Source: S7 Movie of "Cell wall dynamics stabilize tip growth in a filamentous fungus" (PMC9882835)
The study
The authors map cell wall thickness around living hyphae of the filamentous fungus Aspergillus nidulans, from the distance between a plasma membrane label and a fluorescent lectin on the outer wall surface. They combine this with imaging of secretory vesicles and with perturbations of growth, turgor or trafficking.

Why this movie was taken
It tests interference with vesicle supply. The hypha carries sarA6, a temperature-sensitive allele of sarA, which encodes a GTPase governing exit from the endoplasmic reticulum. It is switched to the restrictive temperature (37°C) with an objective heater, which typically takes up to about 30 min. Grey: mCherry-RAB11, marking post-Golgi exocytic vesicles. Coloured circles along the cell outline: local wall thickness h, from 0 (dark blue) to 200 nm (dark red). Single panel, mid-plane spinning disk confocal, 7 frames; printed clock from 0 to 36 min, with the temperature also printed on later imagery. The length of the white scale bar is not stated for the movie (2 µm in the related figure).

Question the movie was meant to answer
What happens to the vesicle signal, wall thickness, growth and shape of the hyphal tip after the temperature shift?

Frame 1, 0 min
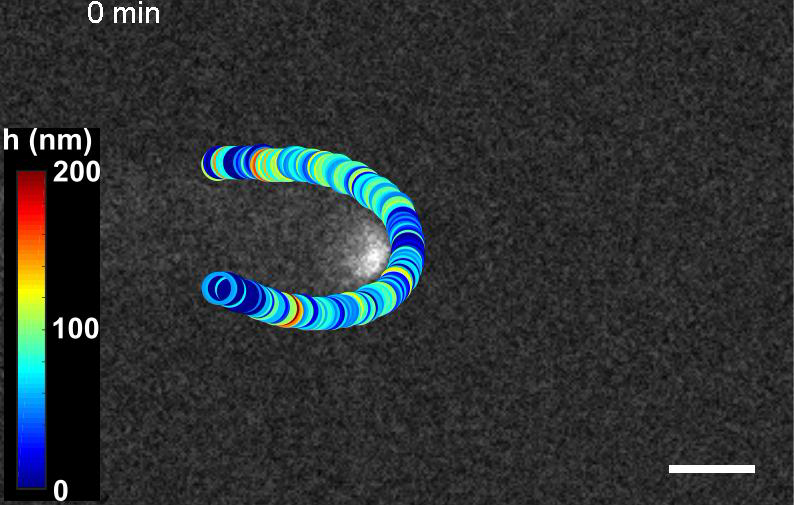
This Aspergillus nidulans hypha appears poised for polarized tip growth, with its secretory vesicles gathered behind the apex. In filamentous fungi, cargo leaves the endoplasmic reticulum under control of the SarA GTPase, passes through the Golgi and reaches the tip on RAB11 carriers, which deliver membrane, wall synthases and wall precursors or modifying enzymes. Turgor stretches and thins the young apical wall, so exocytosis must keep replacing material; farther back, the wall typically matures and stiffens, confining expansion to the tip.

Here mCherry-RAB11 forms a compact cap pressed against the apical membrane, slightly to one side of the dome's midline, and fades into the cytoplasm behind, so post-Golgi supply still appears intact. The wall over the dome is thinnest next to this cap, mostly below about 60 nm, and reaches roughly 60–100 nm along much of the flanks. Isolated extremes and the low values at the traced ends are probably measurement noise.

Heating will inactivate the sarA6 product and should starve this cap from upstream, though with a delay as the objective warms and vesicles already made are used up. The test is whether elongation, wall thickness and tip shape then change together. One frame cannot show growth rate.

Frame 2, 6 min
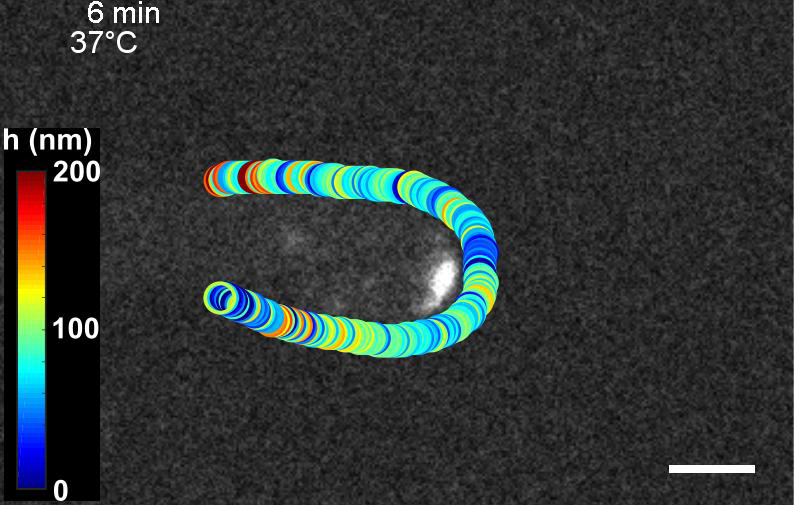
The hypha is still growing by tip extension after the switch to 37°C, so its secretory supply has not yet failed. The apex has advanced by a little under one scale-bar length in 6 min, with the tube keeping nearly the same width, so expansion remains confined to the dome. RAB11 carriers have not dwindled: their summed signal at the tip is about the same as at 0 min, now drawn into a tighter crescent under the apical membrane with a slightly brighter core, again off the midline. Delivery and fusion therefore still roughly balance, and the carriers are probably just packed closer; a small focus shift could do the same.

The wall keeps a thin patch at the apex, mostly below about 60 nm and slightly to one side of the densest vesicles. The flank on the vesicle-rich side has risen to about 70–110 nm, while the other stays near 60–95 nm, so there is no clear general thickening yet. This apical gradient fits continued stretching of young wall balanced by exocytosis. The sarA6 block is probably incomplete, because the sample is still warming or post-Golgi stores remain.

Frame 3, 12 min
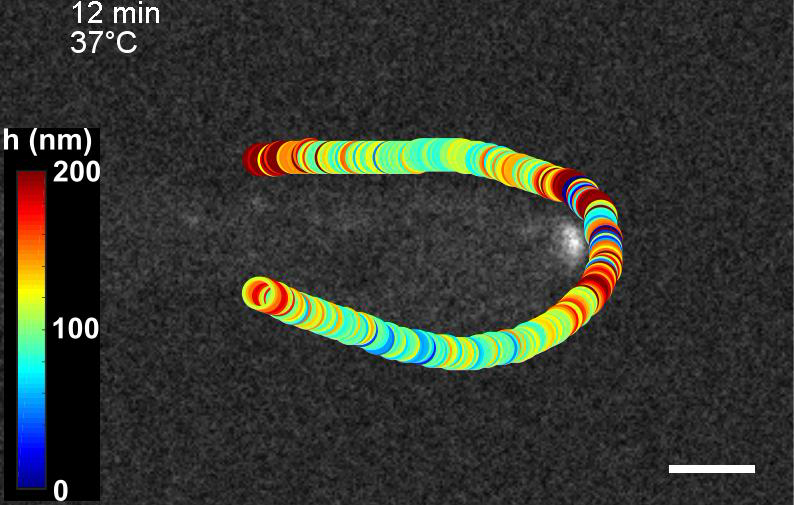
The RAB11 supply at the tip is now falling, yet the hypha has kept elongating: the apex gained about one and a half scale-bar lengths, more than in the previous 6 min, although some forward drift of the cell cannot be excluded. Warming may have sped growth while stored post-Golgi carriers were spent. The bright crescent has shrunk to a smaller, rounder cluster near the midline, with about half the earlier signal but a still bright core. This is consistent with the sarA6 block reaching the tip, although focus could contribute.

The hypha has also begun to swell behind its tip: the tube is about a quarter wider than at 6 min, while the last half scale-bar length of the dome keeps its width, so the front looks tapered. Expansion has spread sideways behind the apex while the tip was still advancing. The continuous thin apical patch is gone. Wall on both shoulders reads mostly 120–200 nm, while the very apex alternates between extremes and is unreliable; the flanks have risen only to about 90–120 nm.

Sustained stretching without supply should thin the wall, so thickening suggests that expansion slowed late in the interval while synthases already in the membrane kept working; fewer wall-loosening enzymes could also contribute. Neither is visible here.

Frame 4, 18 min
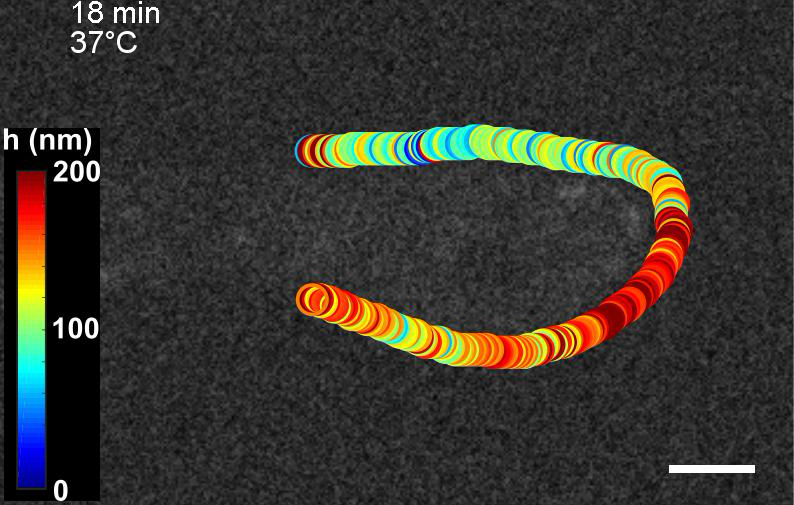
The hypha has nearly exhausted its apical vesicle supply, and tip extension is slowing. The RAB11 cluster has collapsed to a faint remnant under the apex, with another weak patch behind it near one shoulder, as expected if blocked endoplasmic reticulum exit no longer refills the pool consumed by fusion. The apex moved forward about 0.8 scale-bar lengths, but the swelling behind moved about half a length in the same direction. If that was drift, true extension was only about 0.3 lengths; if the swelling itself was still expanding forward, it was more. Either way it is well below the previous gain, and the last carriers or the already deformable wall probably sustain it.

The wall at the apex and along one shoulder now reads mostly 150–200 nm, while the opposite shoulder, nearer the remnant, reads about 90–140 nm; its higher values at 12 min were therefore not sustained. The dome has become lopsided, with a long oblique slope on the thick side, perhaps because that side stopped yielding first. Slower growth supports the earlier idea that synthases already in the membrane keep adding wall while stretching fades, although channel misalignment could exaggerate the side-to-side difference.

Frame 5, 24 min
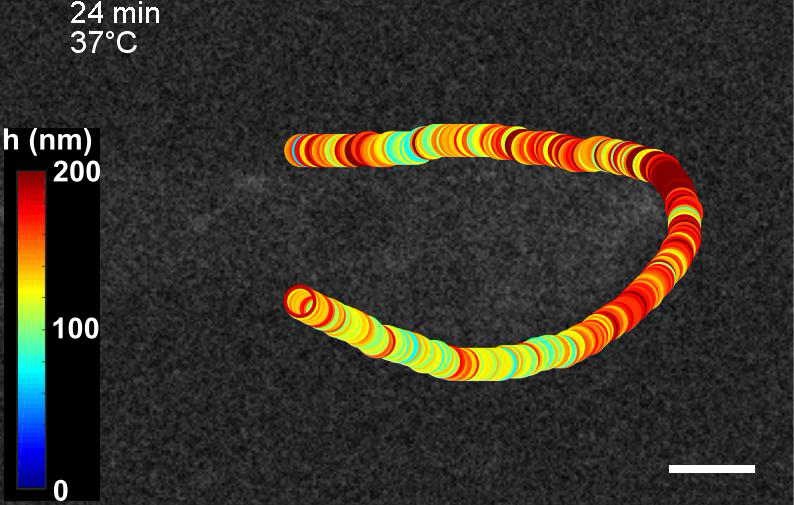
The hypha is elongating very slowly at most. The apex itself gained only about 0.13 scale-bar lengths; it moved about 0.2 lengths away from the swelling behind it, which had slipped slightly backward, so a small residual extension is likely. RAB11 has no compact apical cluster left, only a faint haze beneath the apex and one shoulder, much as at 18 min. This fits a sarA6 block that has exhausted the post-Golgi pool, although residual fusion could maintain the slight advance.

Both shoulders of the dome now read mostly 150–200 nm, so thick wall covers the whole apex, as expected if synthases already in the membrane keep adding polymer while stretching nearly ceases. Reduced delivery of wall-loosening enzymes could also contribute. The swollen region is slightly broader again, by about 7%, so sideways expansion has not quite stopped.

The flanks moved oppositely: the formerly thinner one rose to about 130–180 nm, while the other fell to about 100–140 nm. This suggests a shift in channel alignment, weakening my earlier idea that the thicker side stopped yielding first.

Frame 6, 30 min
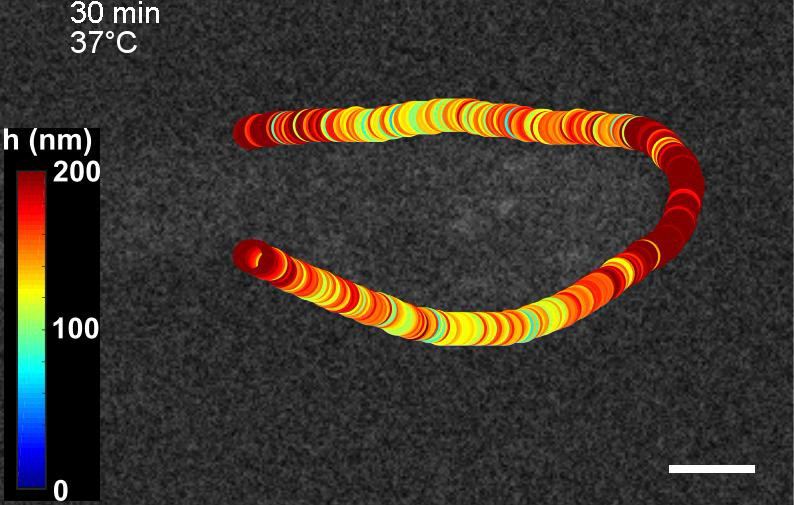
The hypha's tip growth is now minimal, while wall continues to build up over the apex. The cell shifted sideways and the apex itself gained only about 0.02 scale-bar lengths; the swelling slid back about 0.2 lengths, so a similarly small extension relative to it remains possible and complete arrest is not shown. Wall across nearly the whole dome now sits at or near the 200 nm ceiling, so it could be thicker than shown. This strengthens the idea that synthases already in the apical membrane keep adding polymer that stretching no longer thins. The starting gradient has reversed: the apex exceeds the flanks. The flanks read mostly 110–170 nm, roughly double their value at 6 min on average, so thickening is strongest at the tip but not confined to it; wall deposition away from the apex or an offset from warming could both raise them.

RAB11 has lost even its haze beneath the apex; only faint, scattered patches remain farther back, barely above background. They may be leftover post-Golgi compartments or carriers that are no longer focused at the tip.

The longer outline shows the swelling to be about 1.7 times as wide as the older tube behind it. It did not widen further, and the last scale-bar length of the tip is about a tenth narrower than at 24 min.

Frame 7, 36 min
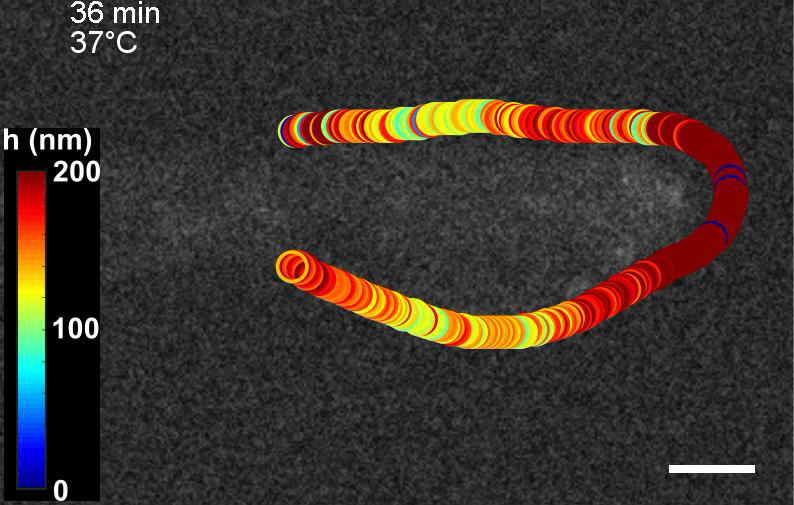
The hypha's thick apical wall is spreading backward, while RAB11 gathers weakly behind the apex again. Wall over essentially the whole dome reads at the 200 nm ceiling, and this cap now reaches farther along both shoulders, with about 150–200 nm beyond it and roughly 110–150 nm on much of the flanks farther back. Deposition therefore still outpaces thinning by expansion, at least on the shoulders; at the apex the ceiling hides any further gain. Synthases already in the apical and subapical membrane probably sustain it. The few near-zero values within the thick cap are almost certainly failed measurements.

RAB11 signal in the apical region is higher than at 30 min: loose patches lie about half to one scale-bar length behind the apex and beside one shoulder, the brightest near a quarter of the starting peak. No compact cap presses against the apical membrane. Leaky endoplasmic reticulum exit or recycled membrane could feed these carriers, and focus could also contribute.

The apex moved forward about half a scale-bar length, but the swelling moved about half as far, so drift explains part of this and residual extension is probably about 0.2 lengths. The swelling kept its width, while the tip ahead of it is now no wider than the growing tip at 6 min. Slight extension may therefore be continuing as a narrower tip.

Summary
This hypha grows by sending RAB11 carriers to its apex, where fusion supplies membrane and wall-building and wall-loosening proteins while turgor stretches the young wall. At 0 min the carriers form an apical cap beneath wall mostly under about 60 nm, thinner than the flanks. At 6 min the same amount of signal is packed more tightly and the tip is extending. By 12 min the cluster has lost about half its signal, although that interval had the greatest advance (about 1.5 scale-bar lengths); the shoulders have thickened and the tube has widened by about a quarter. By 18 min only a remnant persists. The apex then moves about 0.8, 0.13, 0.02 and 0.5 lengths per interval, but much of that variation is probably drift: relative to the swelling it gains only about 0.2–0.3 each time. Apical wall reaches the 200 nm display ceiling by 30 min and stays there at 36 min, when some RAB11 gathers loosely behind the apex. The sarA6 block probably starves the tip after a delay set by warming and stored carriers. Synthases already in the membrane may then keep depositing wall that is stretched less.

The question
After the shift, the RAB11 cluster halves (12 min), nearly vanishes (18 min), is lowest at 30 min and recovers slightly, without a compact cap, at 36 min. The apical wall goes from thinnest to thickest, rising at least threefold (0 versus 30–36 min), while the flanks roughly double. Growth first continues, then falls to a small residual rate; complete arrest is not shown. The hypha swells behind a lopsided, tapered tip. The movie answers what happens in this hypha clearly for vesicles and apical wall, and mostly for growth and shape. It answers cause only partly: there is no wild-type hypha at 37°C and sample temperature is not tracked minute by minute. A growing hypha in another movie of the study kept a steady wall of about 65–90 nm for 15 min, so thickening is not usual during growth. Warming could still shift channel alignment: at 24 min the two flanks changed in opposite directions, and both flanks thicken over time, so part of the rise may be an offset, although the apex rises most.

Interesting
1. The wall thickens while the tip is still advancing: the shoulders are already thick at 12 min, after the fastest interval. Less stretching therefore may not fully explain it; lost wall-loosening enzymes or a swollen, less compact wall could contribute. Moderately sure. Test with faster imaging of growth and thickness, and electron microscopy.

2. The tube swells behind the tip, to about 1.7 times the older tube's width, with most of the widening between 6 and 12 min, as vesicles began to fall and before growth slowed. Shutting down the conventional secretory pathway in A. nidulans is known to stop growth and swell the apical region (PMC9021693), but warming may also have changed growth. Sure of the shape and its timing, unsure of the cause. Test by tracking wall-bound beads in sarA6 and wild type.

3. At 36 min RAB11 signal returns weakly behind the apex, alongside slight extension of a tip no wider than at 6 min. Leaky ER exit might feed it, or recycled membrane: the chitin synthase ChsB is normally internalized behind the tip and returned through the trans-Golgi network on a RAB11-dependent route (PMC5880334). Focus could also explain it. Low confidence. Test with z-stacks, longer imaging, an endocytic block and return to permissive temperature.

